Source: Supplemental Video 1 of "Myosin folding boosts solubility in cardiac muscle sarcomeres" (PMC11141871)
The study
The authors label myosin in adult mouse hearts by AAV9-driven, cardiac-specific expression of the regulatory light chain MYL2 fused to GFP, which replaces part of the endogenous MYL2. They ask whether mavacamten, a small-molecule myosin inhibitor used for hypertrophic cardiomyopathy, affects how myosin moves within sarcomeres.

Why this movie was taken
It is a photobleaching (FRAP) series in a cardiac muscle cell of the papillary muscle in an intact, splayed-open heart, imaged by multiphoton microscopy at room temperature in Tyrode's solution. The text cites it with the hearts given 10 µM mavacamten for 1 h; the file's caption does not state the treatment. Green is MYL2-GFP; the stripes are thick filaments in sarcomeres joined end to end. A small, randomly chosen volume is bleached with high-intensity excitation. Single panel; the first frame has no clock and is probably pre-bleach; the last reads 7 min. Scale bar probably 5 µm, as in the matching figure.

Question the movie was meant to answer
How does MYL2-GFP fluorescence in the bleached and unbleached parts of the sarcomeres behave over the minutes after bleaching?

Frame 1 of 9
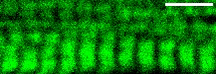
Each bright block is the A-band of one sarcomere, where hundreds of thick filaments lie in register, with MYL2-GFP clasped around the lever-arm necks of their myosin heads. The blocks repeat every 2.1 µm and are about 1.4 µm wide at half height if the bar is 5 µm, matching relaxed cardiac sarcomeres and the roughly 1.6 µm length of a thick filament. The gaps are I-bands with their Z-discs, which hold thin filaments but no myosin, so the tagged light chain has incorporated into the filaments. The gaps are not empty, however: they keep roughly a third to a half of the A-band signal. Most of that is probably blur and filaments at other depths, but it could hide some unbound light chain or myosin.

In working muscle, some heads cycle on actin while others rest folded against the filament backbone, a balance mavacamten is known to shift toward rest. The filament is also not permanent: in other work on mouse heart, free monomers are thought to move in and out of intact thick filaments (PMC9528119). Bleaching will mark one group of molecules so that exchange can be followed; GFP reports the light chain, so heavy-chain movement must be inferred.

For now the muscle appears intact and unbleached. One myofibril bundle carries eleven regular, strongly labelled A-bands with no abrupt dark patch, while the neighbouring cytoplasm is dimmer and poorly striated, probably because its myofibrils lie partly out of focus.

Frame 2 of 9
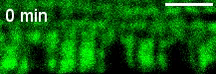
The laser has destroyed the GFP on one set of myosin light chains; the myosin itself is presumably still in place. Three patches of the myofibril, about 2.4 to 3.3 µm long, have gone nearly black, and the unbleached A-bands keep their positions and spacing, so the muscle has not visibly contracted or torn. The cell-border end of the right-most A-band is dark too, probably the edge of a fourth bleached area that lies mostly out of view.

Each patch reaches across an I-band into the A-bands on both sides, so the six flanking sarcomeres are only partly bleached, and to different degrees. Beside the middle patch, each A-band keeps a fluorescent strip on its far side, itself dimmer than before; beside the right-hand patch, one A-band keeps only about a sixth of its label, while another at the left-hand patch keeps about half. Many thick filaments are probably now dark at one end and labelled at the other, with labelled myosin less than a micrometre away.

The patches are still distinct at 0 min, which suggests that most MYL2-GFP is bound, since a large free pool should refill such small patches within seconds. Labelled molecules could later arrive from the same filament's other end, from neighbouring filaments or from an unbound pool. The unequal bleaching helps to tell these apart, because an A-band that can only share its own label should stay as depleted as it is now.

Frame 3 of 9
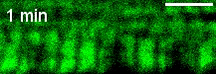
Labelled myosin light chain is already returning to the bleached ends of the thick filaments. At 1 min the six partly bleached sarcomeres have risen from about 35% to 50% of their pre-bleach MYL2-GFP signal, roughly a quarter of what they lost, and all three patches are narrower and less black. The cores still look dark, partly because they are I-bands with no myosin to relabel.

The return does not clearly spread from the labelled ends. Each part of the bleached half has regained a similar share of its loss, about 20 to 26%, whether it lies beside the I-band or next to the labelled half. A front of molecules creeping along each filament would favour the labelled side. More probably, myosin or MYL2 alone arrives across the whole width, from an unbound pool or from filaments above, below and beside the bleached volume. GFP recovering from a reversible dark state, or unbleached filaments drifting into focus, could also give an even rise.

The labelled remnants have brightened slightly rather than dimmed, so they show no net loss. The intact A-bands hold their brightness and spacing, so contraction does not explain the filling.

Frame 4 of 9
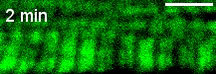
Labelled light chains are now refilling the bleached ends of the thick filaments, and the A-bands are regaining their outline. The partly bleached sarcomeres are back to about two thirds of their pre-bleach signal, having regained half of what the laser removed. In the right-hand patch, the dark zone has shrunk to a narrow gap about as wide as an I-band, and the middle patch has narrowed in the same way. Because the signal rebuilds the A-band pattern and stays low in the I-band, the incoming MYL2-GFP is probably bound at thick-filament sites rather than just diffusing through the cytoplasm.

The A-band beyond the right-hand patch had only about a sixth of its label left, yet it is now a dim, nearly complete block at about 55%. It has regained the same share of its loss as A-bands that kept far more. Its own labelled remnant could not supply this, so label probably comes from outside the filament: neighbouring filaments, those above or below the bleached volume, or an unbound pool.

Refilled regions remain dimmer than intact A-bands, which hold their brightness. New synthesis cannot explain recovery in minutes, since myosin heavy and light chains in mouse heart turn over with half-lives near 11 days (PMC9528119), so existing molecules are probably redistributing. The labelled remnants have brightened since 0 min, so any label they give up is being replaced.

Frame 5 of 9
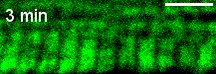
Labelled light chains are becoming more evenly spread along the partly bleached thick filaments. The two A-bands flanking the middle patch now fill out almost to their normal width, and the dark zone between them has narrowed to about an I-band. The right-hand of these two still has slightly more MYL2-GFP toward its unbleached side, but that difference is smaller than at 2 min. In the left-hand patch, two A-bands are re-emerging with a dark I-band between them. Their upper parts are dimmer than their lower parts, but so they were before bleaching, most clearly in the left one.

The gain from 2 to 3 min is smaller than in the first two minutes: the partly bleached sarcomeres go from about 67% to 73% of their pre-bleach signal, and these A-bands are still dimmer than their intact neighbours. The bleached halves are doing the catching up, while the labelled remnants stay level. The ends therefore even out by gain on the dark side without a matching net loss from the labelled side, which again suggests supply from outside the filament.

If this heart did receive mavacamten, inhibiting myosin has not stopped the exchange; whether it changes the rate needs an untreated heart.

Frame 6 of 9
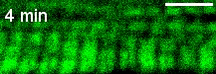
Labelled light chain is becoming more evenly shared between the two halves of the partly bleached thick filaments, though the step from 3 to 4 min is small, about 3% of the pre-bleach signal. In the A-band just right of the middle patch, the formerly bleached side now carries about as much MYL2-GFP as the side that kept its label, so the end-to-end difference seen at 3 min has gone. This fits myosin, or MYL2 alone, leaving and rebinding all along the filament.

That A-band also shows a dim line between its halves. A weaker dip was there at 2 and 3 min, but none before bleaching, and intact A-bands do not show it clearly. The head-free bare zone at the M-line is one candidate. Slower refilling of the filament middle is another, because in cultured myotubes myosin exchanges faster at the filament tips (PMC8972040).

The bleached A-bands remain dimmer than intact neighbours, and the I-bands between them stay dark. Their signal has nevertheless more than doubled since 0 min, far more than sharing out their own remaining label could give, so supply must include molecules from outside the bleached part of the filament. The tissue shifts by about 0.1 to 0.2 µm here, and the better-defined striations in the weaker myofibrils above are probably due to focus, so some newly visible label could be filaments entering the plane.

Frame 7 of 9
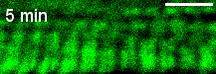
Exchange of light chains continues slowly. Most of the partly bleached sarcomeres gain a few per cent from 4 to 5 min, reaching about 80% of their pre-bleach signal, while intact sarcomeres barely change. The A-bands flanking the middle patch are now dim but fairly even blocks. All remain dimmer than their intact neighbours, and the I-band between the middle pair is back to about its original faint level.

Evenness between the two ends is informative. If much of the MYL2-GFP were fixed in place, the end that escaped bleaching should stay brighter. Its match with the bleached end suggests that most of the label can be exchanged within minutes. The A-bands also agree with one another at about 70 to 85% of their starting signal, although they were bleached to very different depths, so they seem to draw on a shared supply rather than each on its own remnant. Filaments above and below the bleached spot and an unbound pool are the likeliest sources; intact A-bands farther along show no clear loss.

The midline dip right of the middle patch is shallower than at 4 min but stays in the same place, and a similar dip is visible in a partly bleached A-band at each of the other patches. It is therefore unlikely to be noise alone, though a bare zone and a slower-filling filament middle still look alike.

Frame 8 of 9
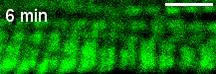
Exchange of light chains has slowed further, since the step from 5 to 6 min adds only about 2 to 3% of the pre-bleach signal, close to the noise. The A-bands flanking the middle patch keep MYL2-GFP across their full width and are still dimmer than the intact A-bands next to them. In the left one, the side facing the patch is now brighter than the side away from it, so label is no longer concentrated at the end that escaped bleaching.

Of the signal the laser removed, about half came back in the first two minutes and about three quarters has returned by now. Slowing is expected as labelled and bleached molecules mix and the difference driving net recovery shrinks, but one small step cannot show that recovery has ended. Myosin could also keep swapping places without any visible change. The slight lean and shift of the left-hand A-bands is probably tissue drift: sarcomere spacing is unchanged, so contraction is unlikely, and small brightness differences there should not be read as new recovery.

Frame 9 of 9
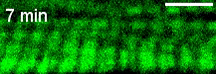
Light chain exchange is still adding label at 7 min rather than standing at a plateau. All six partly bleached sarcomeres gain about 4 to 7% of their pre-bleach signal in this last minute, while intact ones gain about 1%; they now stand near 88%, with roughly four fifths of the lost signal restored. The A-band left of the middle patch is a fairly full block. Its partner to the right is brighter on the side facing the patch, the end that was bleached, extending a weaker lean seen at 5 and 6 min. Across the A-bands, the bleached halves have reached about 87% of their starting signal and the labelled halves about 81%, so the two ends are roughly equal and label is clearly no longer confined to the ends that escaped bleaching.

Over the whole series, recovery was fastest in the first two minutes, slowed, rebuilt the A-band pattern, and was similar in lightly and heavily bleached A-bands. That best fits myosin, or MYL2 alone, exchanging with a shared supply: neighbouring filaments, especially above and below the bleached spot, and an unbound pool. Slow axial drift could contribute to the late rise. Intact A-bands show no obvious loss after the bleach. If mavacamten was present, it did not abolish exchange, but any effect on rate requires quantified untreated hearts.

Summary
Thick filaments in this cardiac muscle cell exchange their MYL2-GFP within minutes while their order persists. Before bleaching, eleven labelled A-bands alternate with dimmer, myosin-free I-bands. At 0 min the laser darkens three patches, each spanning an I-band and parts of the A-bands on both sides, so many filaments probably have one dark and one labelled end. The six partly bleached sarcomeres fall to about 35% of their pre-bleach signal, then rise to 50% at 1 min, 67% at 2 min, 73% at 3 min and 88% at 7 min. Half of the lost signal is back by about 2 min and four fifths by 7 min; recovery slows but does not clearly stop. The A-band pattern returns and sarcomere spacing holds. The first minute's return is similar across the whole bleached half, not a front from the labelled end, and heavily bleached A-bands recover the same share as lightly bleached ones. The likely process is that myosin, or MYL2 alone, leaves and rebinds along the filaments and is drawn from a shared supply: neighbouring filaments, those above and below the bleached spot, and perhaps an unbound pool. In other work, free monomers are thought to move in and out of cardiac thick filaments (PMC9528119).

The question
MYL2-GFP fluorescence rises in the bleached parts, fastest between 0 and 2 min, and is still creeping up at 7 min (frames 2–4, then 5–9). Bleached halves go from about 13% to 87% of their pre-bleach signal. The labelled halves of the same A-bands, themselves dimmed to about 59%, do not lose signal: they rise to about 76% by 2 min and 81% by 7 min. The two ends become even by about 4 min. Fully intact A-bands stay within several per cent of their level just after bleaching, with no clear loss. The movie answers clearly for the bleached parts. It does not show label leaving the unbleached parts, because any loss there is masked by incoming label, noise or drift. It cannot show whether mavacamten changes the rate, because there is no untreated comparison.

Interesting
1. The A-band just left of the right-most one kept only about a sixth of its signal, yet it regained about 78% of its loss by 7 min, close to A-bands that kept half (72–86% overall). Its own remnant cannot supply this, so label probably came from outside the filament. Confidence is high for the pattern and moderate for the cause, because dark-state GFP recovery or axial drift would also look uniform. Bleaching through different depths with three-dimensional imaging, and a fixed-tissue control, would test this.

2. Exchange here looks much faster than in cultured myotubes, where about 20% of tagged myosin heavy chain was replaced in 10 min and half took hours (PMC8972040). Light chains swapping without their heavy chain, or a different pool in adult heart, could explain it. Returning label rebuilds the A-bands, but whole myosin and MYL2 alone would look the same. Confidence is low for which molecule moves. Matched FRAP of tagged heavy chain and MYL2, or two-colour labelling, would separate them.

3. A dim midline lies within a partly bleached A-band at the middle patch from 2 to 7 min, and appears in others later, but was absent before bleaching. It may be the bare zone or a filament middle that refills more slowly than the tips, as tip-biased exchange in myotubes would predict (PMC8972040). Confidence is low, given noise and drift. Averaging many aligned A-bands with an M-line label would test it.

